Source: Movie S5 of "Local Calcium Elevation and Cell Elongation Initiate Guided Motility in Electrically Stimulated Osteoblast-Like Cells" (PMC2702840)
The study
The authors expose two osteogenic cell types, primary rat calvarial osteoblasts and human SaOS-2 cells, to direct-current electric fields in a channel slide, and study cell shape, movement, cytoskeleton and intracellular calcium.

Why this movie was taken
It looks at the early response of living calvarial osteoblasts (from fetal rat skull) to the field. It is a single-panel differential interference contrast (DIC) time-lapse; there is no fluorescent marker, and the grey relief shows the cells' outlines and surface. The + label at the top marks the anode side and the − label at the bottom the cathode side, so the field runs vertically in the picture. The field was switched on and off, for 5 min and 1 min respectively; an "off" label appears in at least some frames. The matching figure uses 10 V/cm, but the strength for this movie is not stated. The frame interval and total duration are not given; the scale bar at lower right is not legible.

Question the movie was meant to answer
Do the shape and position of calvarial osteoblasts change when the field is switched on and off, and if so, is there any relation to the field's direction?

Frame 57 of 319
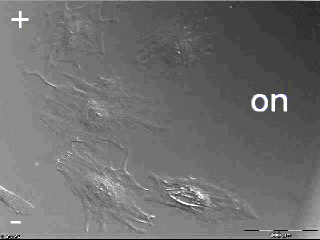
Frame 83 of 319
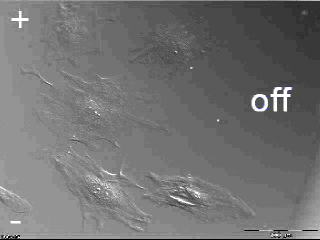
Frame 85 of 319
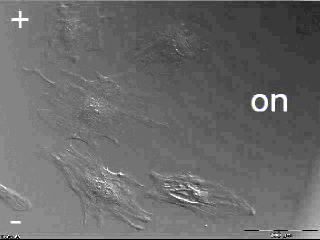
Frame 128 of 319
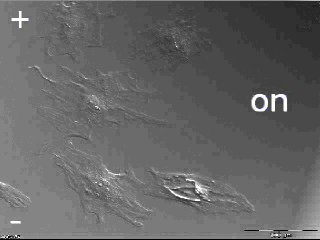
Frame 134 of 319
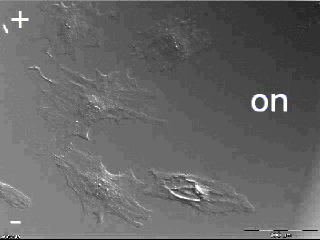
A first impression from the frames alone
Field-off is an active trigger: edges roll up just as body folds flatten. Seen: the most abrupt edge changes fall in the first images of the pauses, not only at field-on. Examples are the bowed strand between the central and lower cells at 57, both flanks of the lower cell at 139, the rolled rims at 217-223, and the taut anode-facing ridge of the central cell at 298-303. In the later pauses the cathode-side cell's folds flatten in the same images. A simple rule of field-on contracts and field-off relaxes cannot explain this antiphase. Inference: there may be an off-response, such as adhesion release, a rebound calcium or Rho pulse after the membrane potential is restored, or a sudden mechanical or thermal step. A pulsed field might then remodel edges more than a constant one.

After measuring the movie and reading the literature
Bone cells' edges snap back when field stops
In one movie of rat bone-forming cells, thin edges of two neighbouring cells pulled back suddenly in the first image after three of four switch-offs of an electric field, while in two of those three pauses folds on a third cell were fading; this was not seen in the one comparable movie of another bone cell type, and its cause is untested.

What is missing comes first. The claim that field-off actively triggers edge roll-up needs a second dish, a ramped-off field, and records of temperature and calcium; none exists here. The one comparable movie, of SaOS-2 cells, does not repeat the edge response.

The movie holds about 60 images stretched over 319 frames, and its labels disagree with the optical step by up to two images. The step puts field-off at 57, 137, 215 and 297. At every switch the whole picture also slides by roughly 4-6 px over several images, all cells together. In the SaOS-2 movie a free speck outside the cells slides too, so part of the paper's 'positional shift' may be slide or optical motion; no free speck confirmed this in the calvarial movie.

After the slide is removed, edges of the lower and central cells still jump in one image at three of four offs: 57, 137 and 215. The lower cell's largest changes are at 137, 139, 215 and 57. Across all cells the first off images change by 0.18-0.24, the later first on images by 0.14-0.18, and other intervals by about 0.10.

Several results weaken this. Off against on gives only p=0.11 with four and three switches. Only off 137 stands out clearly in the share of tiles that lose their match. The upper-right cell changes most at an on-switch and the cathode-side cell during an on period. The lower cell also retracts during ON, at 198-209. So off is a marked moment of retraction in two of five cells, not the only one.

The fold half of the claim holds for one cell: its folds fade at 137, 215 and 297 but hardly at 57. Edges and folds therefore change together in two of four pauses. In SaOS-2 cells, body wrinkles fall clearly in 11 of 12 cell-offs and rise in 9 of 9 later cell-ons, while the on-switch gives the larger overall change.

The cause is untested. Tension followed by failure of weak adhesions fits the one-way retraction best; a cooling or mechanical step is a serious rival because optical changes accompany every switch; a calcium or Rho rebound is possible, but the paper's traces contain no field-off.

The paper describes only field-on contraction. The nearest opened paper on field removal shows slow loss of polarity in Dictyostelium. What is left is an unreported, single-field observation worth a simple repeat.

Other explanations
1. Cooling or mechanical step at off (about 25%). For: brightness and a rigid image shift change at every switch and relax over 3-4 images in both movies; my own estimate of Joule heating at 10 V/cm in saline is about 0.3-0.4 K/s before heat loss. Against: S6 has an equal or larger optical step without clear edge retraction, so the step alone is not enough. No temperature record.
2. Active rebound of calcium or Rho (about 10%). For: field-on calcium starts at the anode side (Fig. 5). Against: flanks and cathode-side rims also retract; the paper's traces have no field-off.
3. Chance coincidence with ongoing deterioration and retraction of the cells (about 10%). For: edges retract during ON too, off vs on p=0.11, one field. Against: the lower cell's three largest changes all fall in first or second off images (chance about 0.002, but chosen after looking).
4. Registration, focus or sampling artefact (about 5%). For: shift, brightness and uneven sampling are real, and part of every switch residual is optical. Against: the jumps leave bare substrate and survive registration and local slip.

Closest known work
Nearest opened paper on field removal: PMC7500600 (passages), Dictyostelium; directionality and F-actin polarity fade over minutes (9.2 min). Same: behaviour after field-off. Differs: slow loss of polarity, other organism, no abrupt edge retraction in the passages. 
PMC2702840 (opened): the same movie, field-on contraction and calcium only.
PMC8942472 (passages): giant Dictyostelium, rear retraction after field ON.
Abstract openings only: PMC6112078 (pulsed fields, Dictyostelium), PMC11378911 and PMC4766498 (Rho and edge retraction without fields), PMC8271258 (cooling raises calcium and tension in rat muscle).
Left as new: abrupt retraction of adherent cell margins in the first image after a DC field ends, in one field of view. Nine searches of titles and abstracts found no such report.

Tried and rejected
Raw frame differences (dominated by shift and brightness). Texture-mask area and newly bare area (ruined by compression keyframes). Automatic margin tracking by column (unreliable before 137). Lower-right wedge (inconsistent shifts) and lower-left box (contains the burned-in minus sign) as fixed marks. The S6 dark spot as a substrate mark: static while a free speck moves, so probably dirt in the optics. The on/off labels as timing. The first reader's frames 139 and 217-223 were corrected to 137 and 215; 298-303 shows only weak edge change. In my first report I said S6 wrinkles vanish at off 'in every cycle'; the numbers give 11 of 12.

